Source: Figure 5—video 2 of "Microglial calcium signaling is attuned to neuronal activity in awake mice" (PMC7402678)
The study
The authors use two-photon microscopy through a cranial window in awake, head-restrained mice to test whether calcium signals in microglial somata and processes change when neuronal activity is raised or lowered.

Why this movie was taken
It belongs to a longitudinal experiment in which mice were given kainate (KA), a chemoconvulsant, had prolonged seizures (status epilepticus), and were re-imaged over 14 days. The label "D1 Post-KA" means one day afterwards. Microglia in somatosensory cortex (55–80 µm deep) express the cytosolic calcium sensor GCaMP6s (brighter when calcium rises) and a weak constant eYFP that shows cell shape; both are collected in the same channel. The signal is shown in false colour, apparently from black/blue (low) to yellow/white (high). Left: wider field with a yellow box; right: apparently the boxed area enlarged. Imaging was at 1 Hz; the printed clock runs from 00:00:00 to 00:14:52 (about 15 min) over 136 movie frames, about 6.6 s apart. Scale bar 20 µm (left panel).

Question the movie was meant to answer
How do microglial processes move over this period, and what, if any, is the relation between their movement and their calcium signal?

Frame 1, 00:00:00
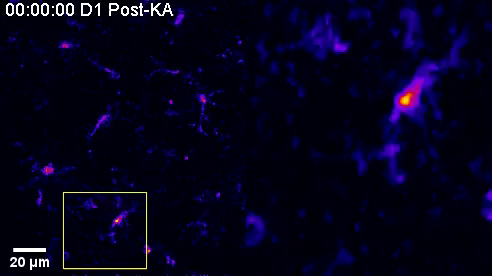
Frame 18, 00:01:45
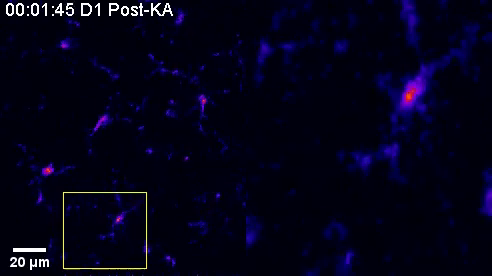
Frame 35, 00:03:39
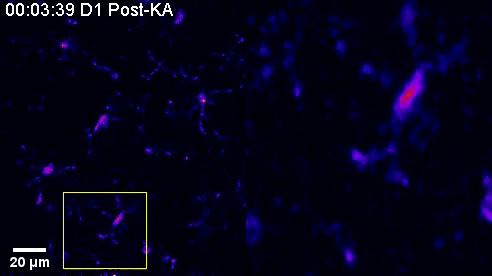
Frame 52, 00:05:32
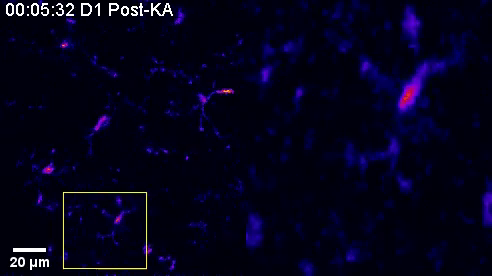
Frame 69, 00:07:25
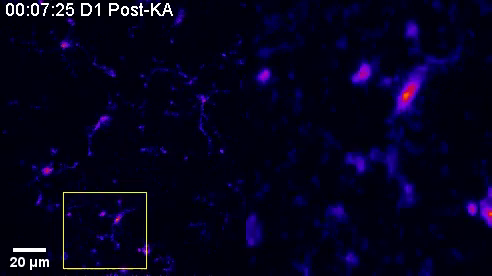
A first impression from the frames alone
Two processes of one microglia converge on a small site as calcium activity concentrates around it, while most cells elsewhere stay quiet. Seen: the left branch lengthens from about 8 to 21 µm and the side process grows about 15 µm and bends until the two ends face each other 4–5 µm apart. By 13:59–14:52 nearly every compartment around that gap is firing, including ones that may belong to other cells. The rest of the field shows only scattered events. Known: process convergence onto small foci increases after kainate seizures (PMC5237828), and ATP/ADP acting on P2Y12 steers processes. Inference: a local source such as a stressed neuron, leaking vessel or small laser lesion may attract processes and excite them over minutes. The movie may therefore catch the build-up of a convergence event with its calcium signature.

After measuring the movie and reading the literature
Neighbouring microglial branches grow and light up together
In one recording made a day after seizures, two branches of a brain immune cell grow into the same small patch of tissue while calcium flashes build up there, but no closing-in on one point could be shown, and the authors already plotted both branches.

What could not be shown comes first: in this one movie there is no evidence that processes converge on a focus, and nothing in it tests a cause. Growth of the two branches, and gathering of signal around them, are real.

Calcium sensor and shape marker share a channel, so a 'new' branch could be an old one lighting up. For 2 of 2 named processes that is ruled out: their later paths are at background in frames 1-30, visible in quiet frames 104-118, and kymographs show advancing fronts. The left branch grows from about 9 to 17 µm in quiet frames, the side process by roughly 15 µm, less exactly. Detached compartments were not tested. Lit area rises from 5.6 to 26.1% in the box and from 3.0 to 4.0% elsewhere. By the same hot-spot ratio, however, the isoflurane and wave movies are as clustered.

Convergence predicts tips pointing at one place. Of 11 movers, 7 have some motion toward the gap, but the mean cosine is 0.00 and no focus beats random directions (p=0.59; the 7 nearest movers, p=0.19). A planted control is found every time with up to 30° scatter and in 94% of runs if 8 of 11 converge, but only 34% if 4 of 11 do. The two tips alone could therefore still be attracted. They close from 8.6 to about 5 µm, then end 6.6-7.0 µm apart.

Calcium in the two processes is unrelated (r=-0.10), while the left branch fires with its sister branch (r=0.58). Against my reading, the side process and upper-left compartments do share late activity (r=0.37, p=0.016; r=0.03 before frame 101).

The best account is the paper's own: extending processes carry more calcium activity. Figure 5F outlines and plots this cell; supplement 2A appears to show the patch without comment; supplement 1 holds only group Sholl curves. Nearest outside result is PMC5237828, convergence on 2-8 µm foci after kainate; PMC4424843 pairs directed growth with calcium at a laser lesion. What is left as new is a local patch of unknown cause.

By-product: Figure 5F traces for processes 2 and 3 seem exchanged. 'Process 3' peaks match the side process 7 of 7 and the left branch 1 of 7; 'process 2' peaks match the left branch 4 of 5, the side process 3 of 5. Both processes extend, so the paper's conclusion stands.

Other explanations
1. Microglial process convergence on a 2-8 µm focus by a minority of processes (12%). For: post-kainate setting; gap narrows from 8.6 to about 5 µm; 7 of 11 movers have an inward component to the gap. Against: mean cosine 0.00; p=0.59 overall and 0.19 within 20 µm; gap reopens; no outside-in order (rho 0.06 and 0.08). Power only 34% if 4 of 11 converge.
2. Laser lesion or leaking vessel drawing processes in (about 5%). For: sharply local and still rising at the end. Against: no obvious scar or inward rosette by eye; a second patch and a bulbous growth on another cell occur in the same field. No vessel or neuron label, and laser power was not varied, so not excluded.
3. Old dim processes lit by calcium (<5% for the two named processes). Against: background early, present in quiet frames, moving fronts. Still open for detached compartments, which could also enter from another focal plane.
4. Drift or display artefact (<2%). Against: drift ≤0.4 px, rest of field nearly flat.
Chance may explain the pairing of two tips within explanation 1 or the best explanation; its rate was not measured.

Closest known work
PMC7402678 (source, opened): same recording and same two processes, extension linked to calcium; differs in not testing direction or clustering.
PMC5237828 (opened), nearest for convergence: processes from one to four microglia converge on 2-8 µm foci after kainate, in slices and in vivo (2 h after kainate); P2Y12-dependent in slices. Differs in time point and, in the passages read, no microglial calcium.
PMC4424843 (opened): after laser injury, first-perimeter processes spread to the lesion and 42% of those cells show calcium transients; same pairing of growth and calcium, with a known lesion.
PMC4634193 (search result only, not opened): altered microglial motility after status epilepticus.
A later P2Y6 calcium paper was looked for and not reached.
Left as new: only the unanalysed local patch.

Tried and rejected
Convergence-centre search with random-direction null (negative), now with planted positive control. Onset against radius (no order). Dim-from-start test (rejected for 2 of 2 processes). Drift and saturation (minor). Hot-spot comparison across movies: not used as evidence, because the top-tile-to-median ratio is as large in the wave (12.8) and isoflurane (13.7) movies as here (11.9), and scales there were approximate. This weakens any claim that the patch is unusual.

